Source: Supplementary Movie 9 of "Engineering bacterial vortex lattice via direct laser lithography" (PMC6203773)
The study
The authors put a dense suspension of swimming Bacillus subtilis (strain 1085, about 10^10 cells per cm3) in a thin hanging drop pierced by 3D-printed microscopic pillars, and study how the pillars affect the collective swimming.

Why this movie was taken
It is part of an experiment in which the size of the square pillar array varies while pillar spacing stays at 70 µm. Pillars are about 14 µm wide and 150 µm tall. Several arrays are in one field, from a single square between four pillars to larger grids; the one at the right edge is cut off. Open suspension surrounds them. The grey image is transmitted light (10x objective). The coloured diamonds between pillars are a computed overlay, not a stain: red means net clockwise and blue net counterclockwise flow in that region at that instant, from image velocimetry. Colour gives only the sign, not the strength. The long white bars at left are not explained. Played at real speed; no clock or scale bar.

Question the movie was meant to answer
How does the direction of rotation in each region behave over time, and does this depend on array size or on position within the array?

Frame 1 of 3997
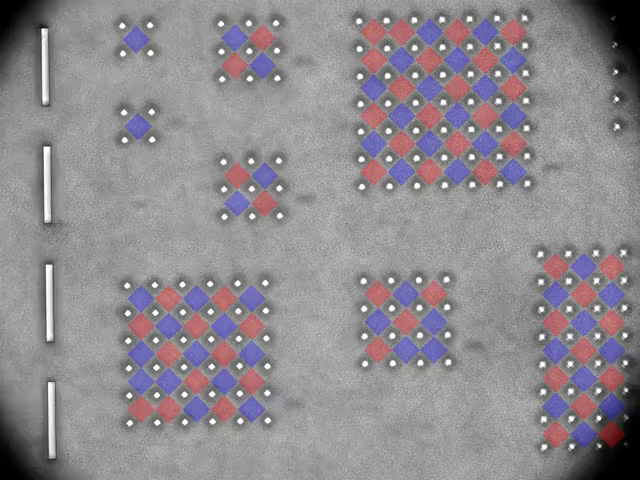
Dense *B. subtilis* behaves here as an active fluid. Each rod swims by rotating a bundle of flagella, pushing fluid backward and forward along its axis; at this density neighbouring cells align and drag one another along. In open suspensions, other work shows that this produces short-lived jets and vortices, often called bacterial turbulence, tens of micrometres across. Pillars 70 µm apart may therefore hold about one vortex per gap. Two neighbours turning in opposite senses move cells the same way along their shared open side, whereas two turning alike would shear against each other there. The experiment asks how long each vortex keeps its sense, and whether that depends on how many neighbours it has.

The bacteria between pillars are already largely organised into alternating clockwise and counterclockwise circulation. Both 2×2 arrays alternate perfectly, but in opposite phases, so the pillars alone do not appear to dictate the sense. The two isolated squares both turn counterclockwise, too few to show a bias. The visible part of the cut-off array alternates throughout. The few mismatches lie on borders: one corner each in the 3×3 and 6×6 grids, and a corner with its adjoining edge region in the 5×5. A single instant cannot show persistence or vortex strength, and individual cells are unresolved.

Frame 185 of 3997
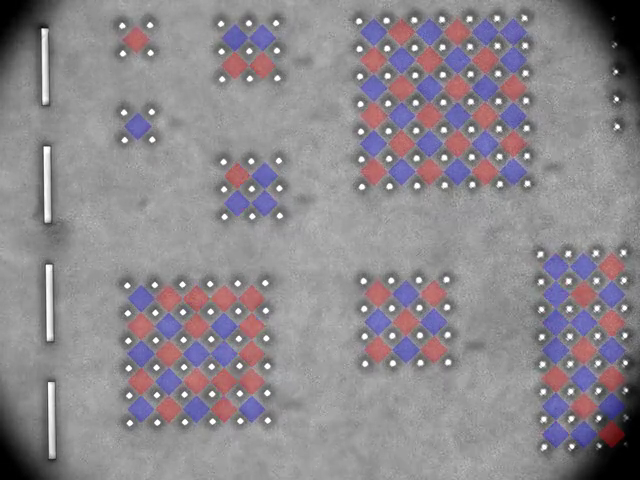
The bacterial vortices now appear to hold their sense better when surrounded by other vortices. The 6×6 grid ends in nearly the same alternating phase it started with. A few interior regions briefly broke step and recovered, and the only mismatch has moved from one corner to another. In the 3×3, two corners and an edge wavered before all nine joined the pattern. Its centre also turned counterclockwise for roughly 14 frames, so four neighbours do not exclude a lapse.

Less surrounded regions flip more often. The lower 2×2 repeatedly lost alternation, regained it twice and once touched the opposite alternation. The upper 2×2 kept it until late. Both isolated squares reversed early, one briefly and one back and forth before settling clockwise, so small arrays are not uniformly unstable. The cut-off array slipped mostly along its edges, though one interior region behind its corner also reversed repeatedly.

Probably, counter-rotating neighbours drag a weakening vortex back into step, while bordering cells are buffeted by turbulent outside flow. The 5×5 qualifies this: two interior regions, beside a disordered edge, are now mismatched. Some flips may only be weak circulation crossing zero, since strength is not shown.

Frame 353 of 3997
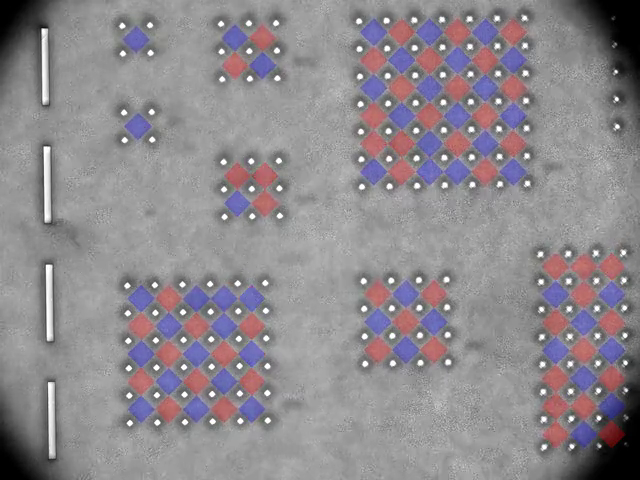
The interior vortices keep returning to the same alternating phase, which strengthens the idea that neighbours stabilise one another. In the 5×5, the interior mismatches lasted about half the interval and then healed; now only one edge region is out of step. This softens the earlier reservation: its interior slipped temporarily without losing the pattern.

Exposed vortices remain labile. In the 3×3, one corner flipped back and forth, and a second corner and an edge region faltered once, while the centre stayed clockwise. The 6×6 restored its old mismatched corner, but four border regions at the opposite corner now break the phase. They alternate with one another, so this is a small reversed domain, probably held together by local coupling. An interior region touching it slipped with the first rim vortices and rejoined only just now, so outside flow acting on the rim is not clearly the trigger.

The 2×2 arrays passed through all-alike states before regaining alternation, the lower one only briefly. They probably have too few neighbours to restore order reliably. Isolation alone does not force lasting reversal: one single square held counterclockwise apart from a momentary flip, while the other wavered and then settled counterclockwise.

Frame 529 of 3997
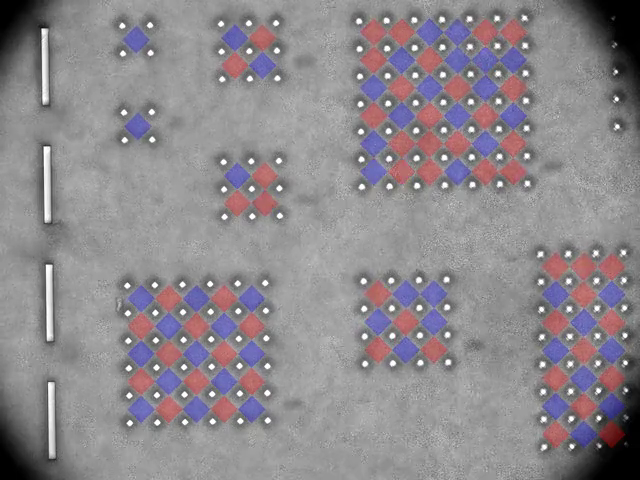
The bacterial vortices now show that a larger lattice is steadier mainly in its core, not immune to slips. The 5×5 briefly lost step at a few sites, then recovered full alternation in its original phase. In the 3×3, seven of the eight perimeter vortices reversed at least once, yet the centre stayed clockwise and all but one corner are back in phase. A centre with four neighbours probably keeps re-entraining the rim as outside turbulence disrupts it.

The 6×6 is a useful counterexample. Its middle rows match the original phase, but six border and two interior regions now oppose it. The reversed corner domain healed early in the interval, so it was less cohesive than I suggested; two of its four sites have since slipped again. A new reversed patch has just spread across the opposite edge and one region inward.

The lower 2×2 drifted from near one alternating phase to briefly complete the other, suggesting that four vortices hold too little memory. Both isolated squares stayed counterclockwise apart from one momentary flip, so stability does not simply rise with size.

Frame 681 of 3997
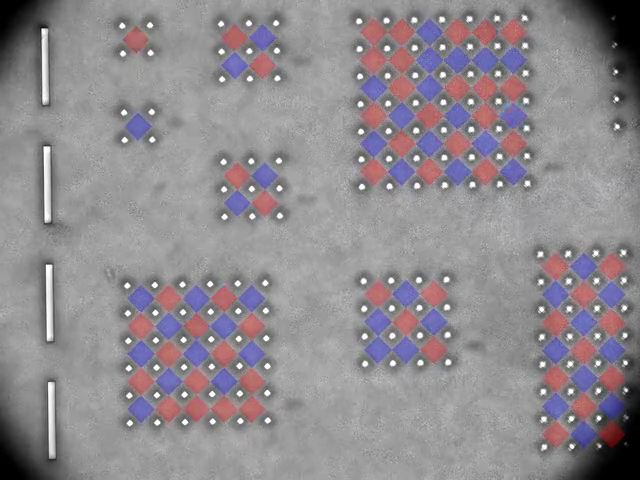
The bacterial vortices keep rebuilding one alternating phase in the larger lattices, but no position is immune to reversal. The 6×6's lower half is fully back in phase. Much of its upper half had also recovered before a new three-vortex strip reversed, an interior vortex first, then the next interior one, and the edge vortex last; four of its six mismatches are now interior. So this fault did not enter from the rim. Probably a flipped vortex drags the next one with it, so coupling can spread a defect as well as heal one.

The 3×3 centre turned counterclockwise again while its rim was disordered, then recovered; only one corner is now out of phase. Either its neighbours stopped supporting it or its circulation weakly crossed zero. In the 5×5, slips along one edge healed, leaving two mismatches on the opposite edge. The visible cut-off array regained full alternation early and appears to have held it.

The upper 2×2 has just completed the opposite alternating phase through disordered states, while the lower passed through all-clockwise and opposite states and came back to the phase it started in. With four vortices, either phase probably works about equally well, with no unflipped core to restore the old one.

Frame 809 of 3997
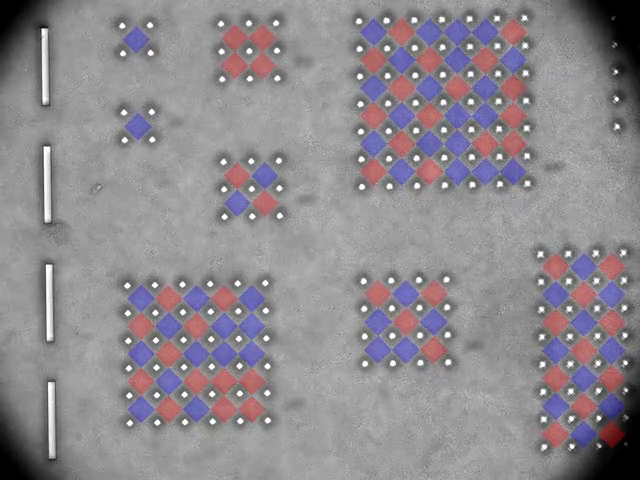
The bacterial vortices in the 6×6 came closest here to losing their lattice phase, and then mostly recovered it. About midway 13 of 36 regions, interior ones included, opposed the original phase, almost all in one half of the array. Six mismatches remain. The upper half is back in phase except for one edge vortex; a patch of three interior and two border vortices persists in one lower quadrant, while the opposite three columns alternate perfectly. This is wandering disorder rather than a fixed weak spot. In the 5×5 the old edge faults healed to full alternation, then new mismatches arose along an adjoining side and in two interior regions.

Smaller groups qualify the role of size. In the 3×3 one corner stayed reversed throughout, usually turning the same way as both neighbours, and the centre lapsed once, so coupling does not always entrain a corner promptly. The lower 2×2 held alternation, which softens my claim that four vortices have too little memory. The upper one wavered, then turned all clockwise and stayed there, so that state can outlast a brief transition. Both isolated vortices end counterclockwise. The cut-off array kept nearly full alternation, even at its visible edges; local conditions such as film thickness or cell activity may matter too.

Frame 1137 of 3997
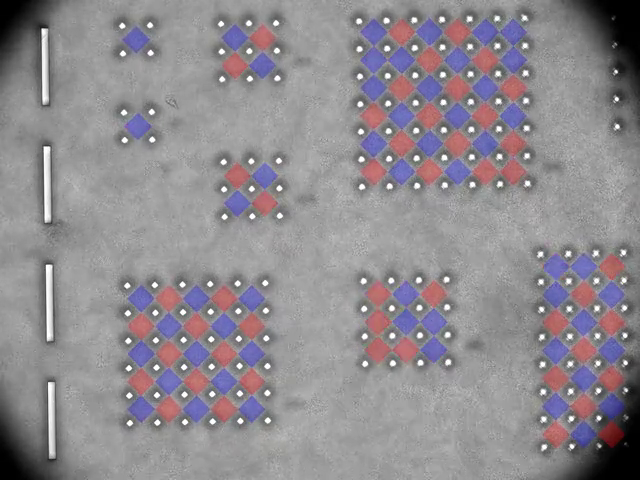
The bacterial vortices have re-locked across the interiors of the two biggest complete lattices, and both kept their original phase. The 5×5 lost order around its interior mismatches, then healed to full alternation. The 6×6 cleared its quadrant patch, and a short reversal along one edge healed too. It appears to have briefly alternated throughout before three border vortices, two of them corners, slipped. This fits vortices with four neighbours being pulled back into step while outside flow keeps disturbing the rim.

The 3×3 went the other way. After near-complete alternation, its centre turned counterclockwise and, with three rim vortices, now forms a connected domain of the opposite phase. This weakens my idea that its centre re-entrains the rim; one fully surrounded vortex is probably too small a core.

The upper 2×2 left its all-clockwise state and settled into alternation, while the lower one recovered its same phase after a lapse. The isolated squares stay mostly counterclockwise, possibly a shared bias, but two are too few to tell. A corner of the cut-off array has just slipped.

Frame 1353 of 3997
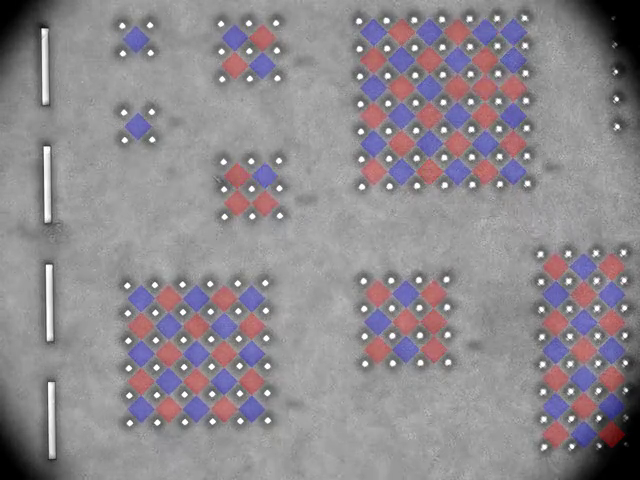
The bacterial vortices show re-entrainment in the 3×3, though only for moments. Its centre returned to clockwise first, while half of the rim was still disordered, and the rim then followed until all nine alternated in the original phase. That order lasted only a few frames: rim vortices kept slipping and rejoining for the rest of the interval, the centre lapsed once more, and one edge vortex is out of step now. I was too quick to dismiss a single central vortex as an anchor, but it does not hold the rim in step.

The 5×5 kept full alternation apart from one momentary corner slip. In the 6×6, border vortices slipped and recovered around a mostly steady core, leaving one corner and one interior vortex out of step. The cut-off array's disorder spread across its first two rows, but deeper rows largely held and it has healed completely.

The lower 2×2 is the contrast: it passed through all-clockwise, all-counterclockwise and the opposite alternation, and is now three-to-one. This again suggests little memory, yet the upper 2×2 only wavered at two corners. Both isolated vortices end counterclockwise, one after a brief reversal, so size is not the sole determinant of persistence.

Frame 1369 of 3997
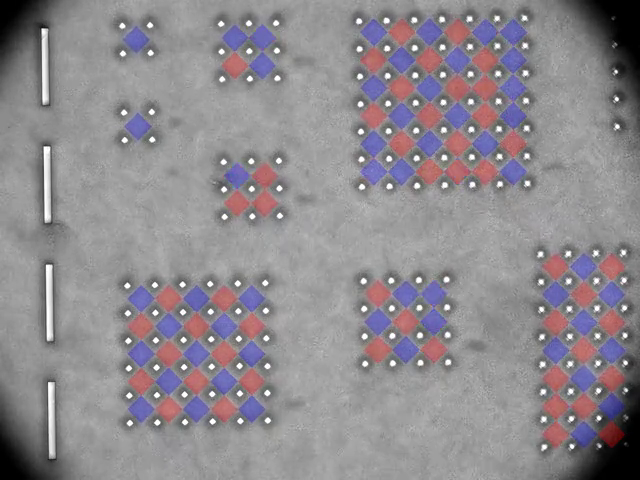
Every vortex that reversed in this short interval sits on a border, where two or three neighbours hold it and open turbulence meets it on at least one side. Every visible region with four neighbours kept its sense, including the whole 5×5 core, the 3×3 centre and the 6×6 interior.

In the 3×3, the slipped edge vortex fell back into step with the centre as the adjoining corner reversed. Probably one push from outside flow weakened both, and only the edge vortex has the centre as a direct neighbour to pull it back. In the 6×6, three border vortices slipped. One now turns opposite to its already mismatched interior neighbour, so a lingering defect may have helped recruit it. One border vortex of the cut-off array slipped too.

The lower 2×2 passed through all-clockwise before a different corner became its lone counterclockwise vortex, while one corner of the upper 2×2 reversed. Both isolated vortices held, so exposure alone does not force a flip; such quick flips may also be weak circulation crossing zero.

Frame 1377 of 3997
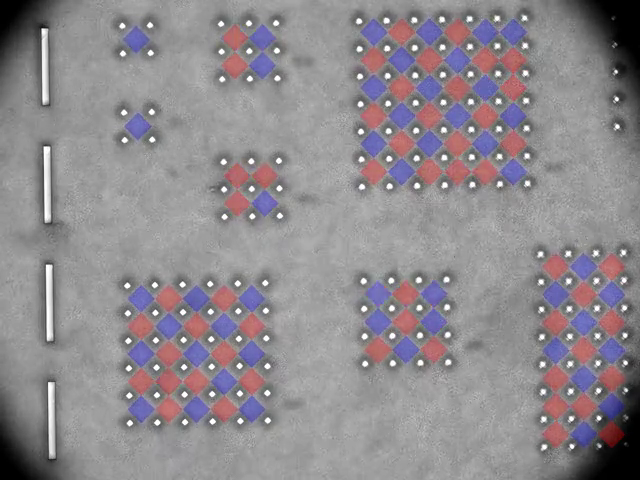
The bacterial vortices show coupling both healing and spreading defects. In the 6×6, the out-of-step interior vortex returned to the lattice phase first and its border neighbour followed, as expected if a vortex held by four neighbours recovers and then drags the exposed one along. A corner also recovered, while an edge vortex beside another, already reversed corner slipped, leaving three mismatches, all on the border.

In the 3×3 a fault ran the other way. On the far side of the reversed corner, the other adjoining edge vortex turned clockwise, and then the next corner reversed. That whole side now alternates in the opposite phase, although the centre beside it has stayed clockwise, so neighbours on the rim can probably outweigh the centre for an edge vortex.

One interior vortex of the 5×5 has turned clockwise although all four neighbours do too, so the core is not exempt. With that mismatched shear all round, it is probably a weak circulation near zero. Neither 2×2 is fully alternating, while the isolated squares and the visible cut-off array are unchanged.

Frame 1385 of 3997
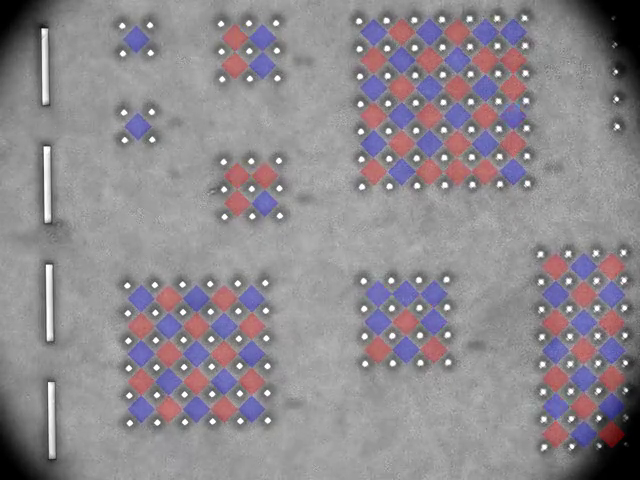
The bacterial vortices are healing isolated faults. The 5×5's interior vortex went back to counterclockwise, against four clockwise neighbours, and a border vortex of the cut-off array did the same against three, so both visible lattices alternate fully again. Counter-rotation lets the bacteria in adjoining vortices stream the same way along shared sides, which probably pulls a lone misfit back. The 5×5 vortex's brief lapse supports the idea that its circulation was weak and near zero. Coupling does not always act promptly: one 6×6 edge vortex still turns clockwise like all three of its neighbours, and that array's three border mismatches are unchanged.

In the 3×3, the edge vortex that had just slipped is counterclockwise again, opposing the centre but matching both reversed corners beside it. The reversed side therefore held together only very briefly, and the corners do not simply outweigh the centre. Its quick return suggests weak circulation under competing pulls, perhaps nudged by outside flow. The small arrays and isolated squares kept their senses.

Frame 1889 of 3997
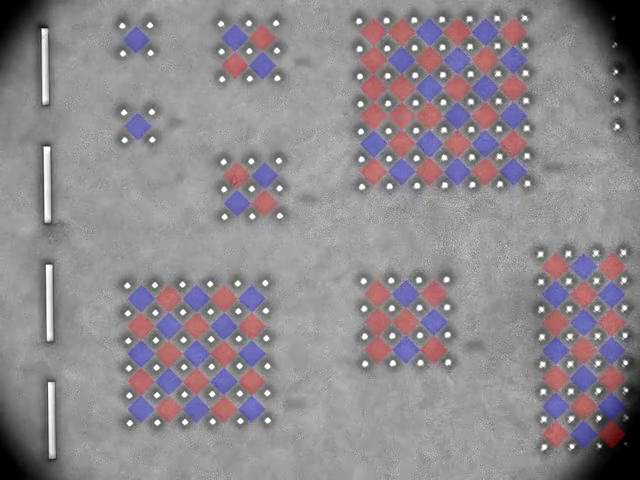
The larger lattices lose vortices, mostly at the rim, while their overall phase persists. The 5×5 fully alternated about two thirds of the time; one corner was disturbed twice, drawing in adjoining border vortices, and two interior vortices flickered, but it healed each time. The 6×6 was rougher. Up to nine of its vortices were out of step at once, chiefly along two opposite sides. It then briefly alternated throughout before three new mismatches arose. These do not adjoin one another, and each turns clockwise like all its neighbours, so they are probably separate weak circulations rather than a spreading domain. One is interior, so four neighbours do not exclude a lapse.

In the 3×3, corners and edges took turns reversing, one edge for about 110 frames, around a centre that lapsed three times for a few frames; all corners are now back in phase, leaving one edge misfit. The upper 2×2 passed through many disordered states before alternating again. The lower settled into alternation and held it. One isolated vortex switched sense repeatedly, spending about half the interval clockwise, and is counterclockwise at this instant, so a confined vortex can sustain either sense.

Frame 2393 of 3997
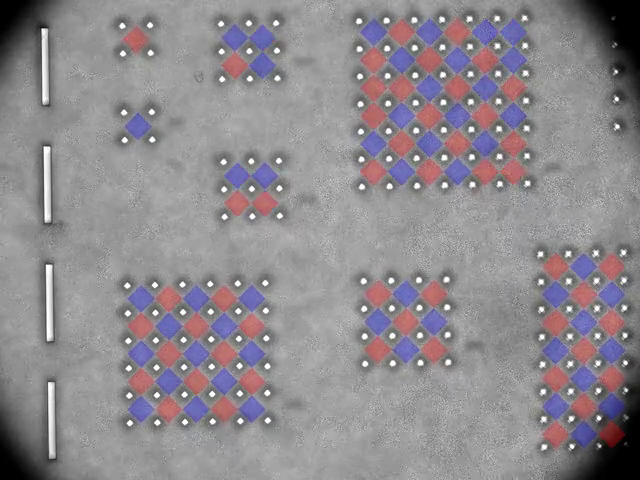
The bacterial vortices in the 3×3 re-locked only after a long disturbance that included their centre. Beside the existing edge misfit, more of the rim reversed and the centre itself turned counterclockwise for about 25 frames. The centre recovered first; most of the rim then slipped at one time or another, and full alternation held, with one brief corner lapse, for the latter half of the interval. This fits the centre re-entraining the rim, though slowly, and calmer outside flow could also explain it.

The 6×6 shows how far a border can depart from its core. Along one whole side most vortices reversed for about 200 frames. They mostly alternated with one another, as a reversed strip would, while the interior stayed largely in the original phase. The strip has dissolved, and three mismatches remain, all on the border. The 5×5 slipped at a few sites but ended fully alternating in its original phase, as did the visible cut-off array after brief border lapses.

The smallest arrays moved the other way. The lower 2×2 held alternation, then lost it, leaving like-turning pairs; the upper 2×2 has one corner reversed. Both isolated vortices turned clockwise at times, and one ends so, which weakens my suggestion of a shared counterclockwise bias.

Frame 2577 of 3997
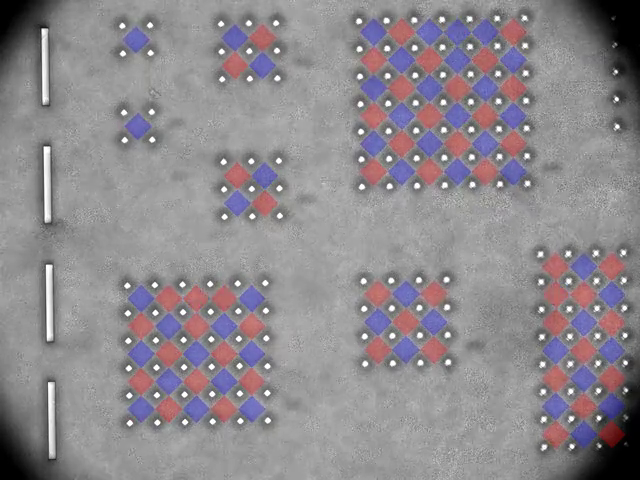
The bacterial vortices re-lock from the inside out, and what persists is the lattice phase rather than any single vortex. The 6×6 lost step at several border and some interior sites; the interior recovered first, then the rim. It, the 5×5 and the visible cut-off array each end with one border misfit turning the same way as all three neighbours. Such lone faults have not recruited neighbours, so they are probably weak circulations pushed across zero by outside flow.

In the 3×3, all four corners reversed at some point and rejoined, one of them for longer. The centre and four edge vortices appeared steady, consistent with corners being most labile because only two neighbours support them.

Both 2×2 arrays regained alternation. The upper held it after one brief corner lapse; the lower lost it again, passing through like-turning pairs, and recovered. I therefore overstated their lack of memory: four vortices can restore order, if less reliably. The isolated vortices, with no neighbours to re-entrain them, flipped repeatedly and both end counterclockwise.

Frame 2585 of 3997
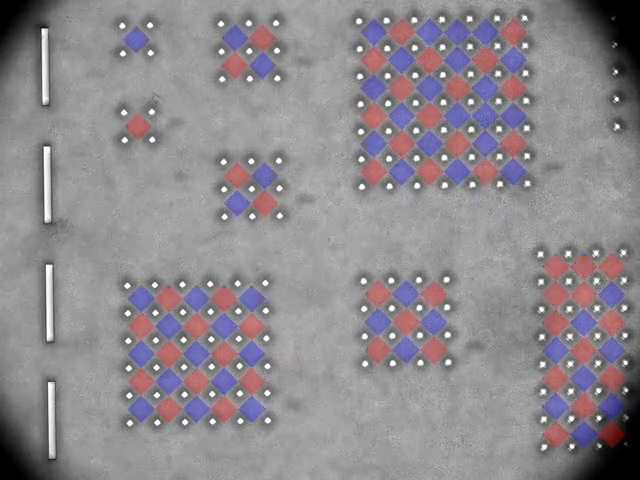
The bacterial vortices gain and lose single faults here without losing the lattice phase. In the 5×5, the edge misfit turned back to counterclockwise against three clockwise neighbours, restoring full alternation, as expected if bacteria streaming along its shared sides drag it into step.

The opposite happened in the 6×6: one interior vortex turned counterclockwise like all four of its neighbours and stayed so, away from the persistent edge misfit. This fault did not spread inward from a reversed rim vortex. It is probably a weak circulation crossing zero, as I suggested for the earlier 5×5 lapse.

In the cut-off array, a second border vortex turned clockwise, diagonal to the existing misfit. The corner between them now has no counter-rotating neighbour, yet it kept its sense. My remark that lone faults stay alone may therefore be too strong, though the two could be independent.

One isolated vortex flipped to clockwise with no neighbour to oppose it. The 3×3 and both 2×2 arrays stayed fully alternating, so small groups can be steady over short spans.

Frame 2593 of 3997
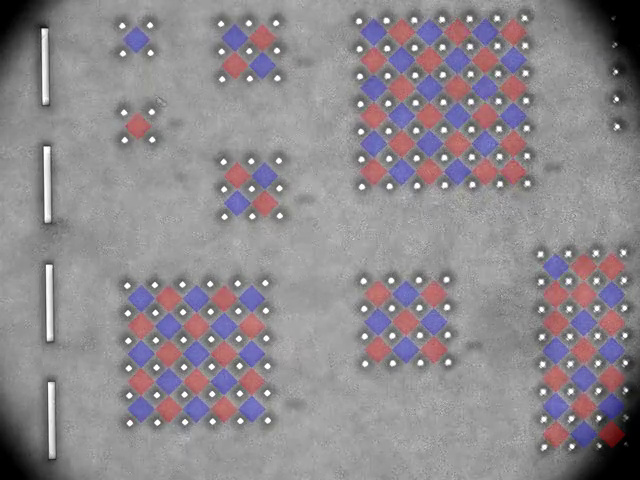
The coupling between bacterial vortices works both ways here, restoring the lattice phase in one array and spreading a fault in another. In the cut-off array, the corner between the two border misfits has turned counterclockwise. It now counter-rotates with both neighbours, so the three form a small connected domain of the opposite phase. The corner gave way only after both neighbours had slipped, probably because bacteria streaming along its shared sides then opposed its old rotation. My remark last time that it kept its sense described a brief lag, and the two misfits, even if independent in origin, probably acted on it together.

In the 6×6, the interior misfit quickly returned to clockwise against four counterclockwise neighbours, which supports a weak circulation near zero, and the persistent edge misfit also rejoined the lattice phase. One corner turned clockwise like both its neighbours, away from either healed site, so outside flow is the likelier cause. The 5×5, 3×3, 2×2 arrays and isolated vortices kept their senses.

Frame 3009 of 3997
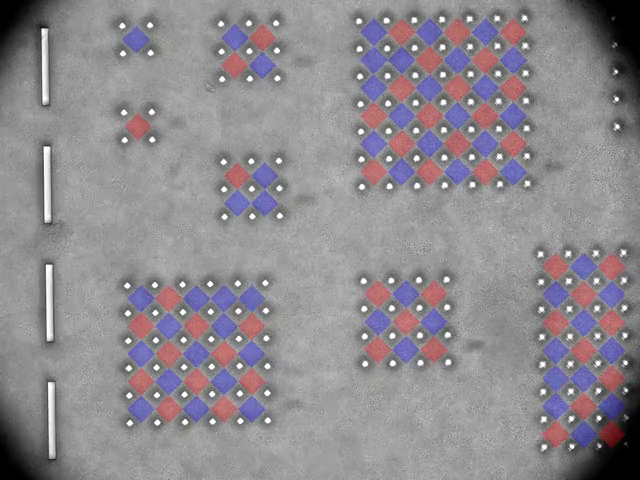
The bacterial vortices keep losing and regaining order at exposed sites while each larger lattice retains its phase. The cut-off array's three-vortex corner domain healed early, so two reversed neighbours could tip that corner but could not hold it against the deeper rows. The same corner lapsed several more times, and border vortices around the array's other visible corner slipped as well.

The 6×6 alternated fully for nearly half the interval. Late on, one corner and the edge vortex beside it slipped, and two interior vortices flickered well away from them, so those lapses probably arose separately. It, the 5×5 and the cut-off array each end with one edge vortex turning counterclockwise like all three neighbours, probably a weak circulation pushed across zero by outside flow. In the 3×3 three corners lapsed in turn, while the edges and the clockwise centre held.

The lower 2×2 strayed furthest: it passed through like-turning pairs, touched the opposite alternation, regained its original phase, then lost one corner. The upper 2×2 turned all clockwise early on, recovered one vortex at a time and then mostly kept its phase. One isolated vortex reversed briefly several times and returned to clockwise each time, so recovery can occur without array neighbours.

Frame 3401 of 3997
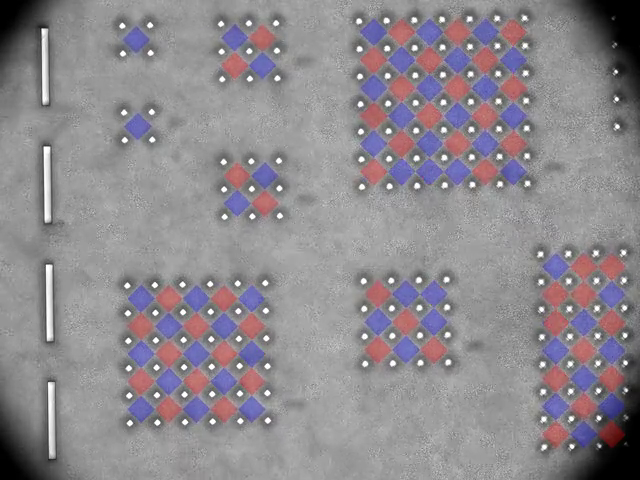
The bacterial vortices can lock a small reversed domain at a lattice's rim. In the cut-off array, the old edge misfit healed, but at another site a corner turned counterclockwise first, then one adjoining edge vortex and later the other reversed. These three now alternate in the opposite phase. For about 70 frames the reversal also held the interior vortex behind that corner before retreating. An earlier domain like this formed corner last, so no single order is required; this one's longer survival suggests that mutual drag among counter-rotating neighbours can resist the surrounding lattice for a while.

Elsewhere the original phase prevails. The 5×5 healed its edge misfit, alternated fully for about 200 frames, then lost two corners and a few border vortices near them before recovering. The 6×6 rebuilt its lower rows after disorder spread from the rim, leaving one edge misfit. The 3×3's rim slipped repeatedly, its centre turning counterclockwise with it once for about 20 frames, and one corner remains reversed.

Both 2×2 arrays regained alternation and held it, the lower after passing through all-counterclockwise and like-turning pairs. One isolated vortex reversed lastingly, and both now turn counterclockwise.

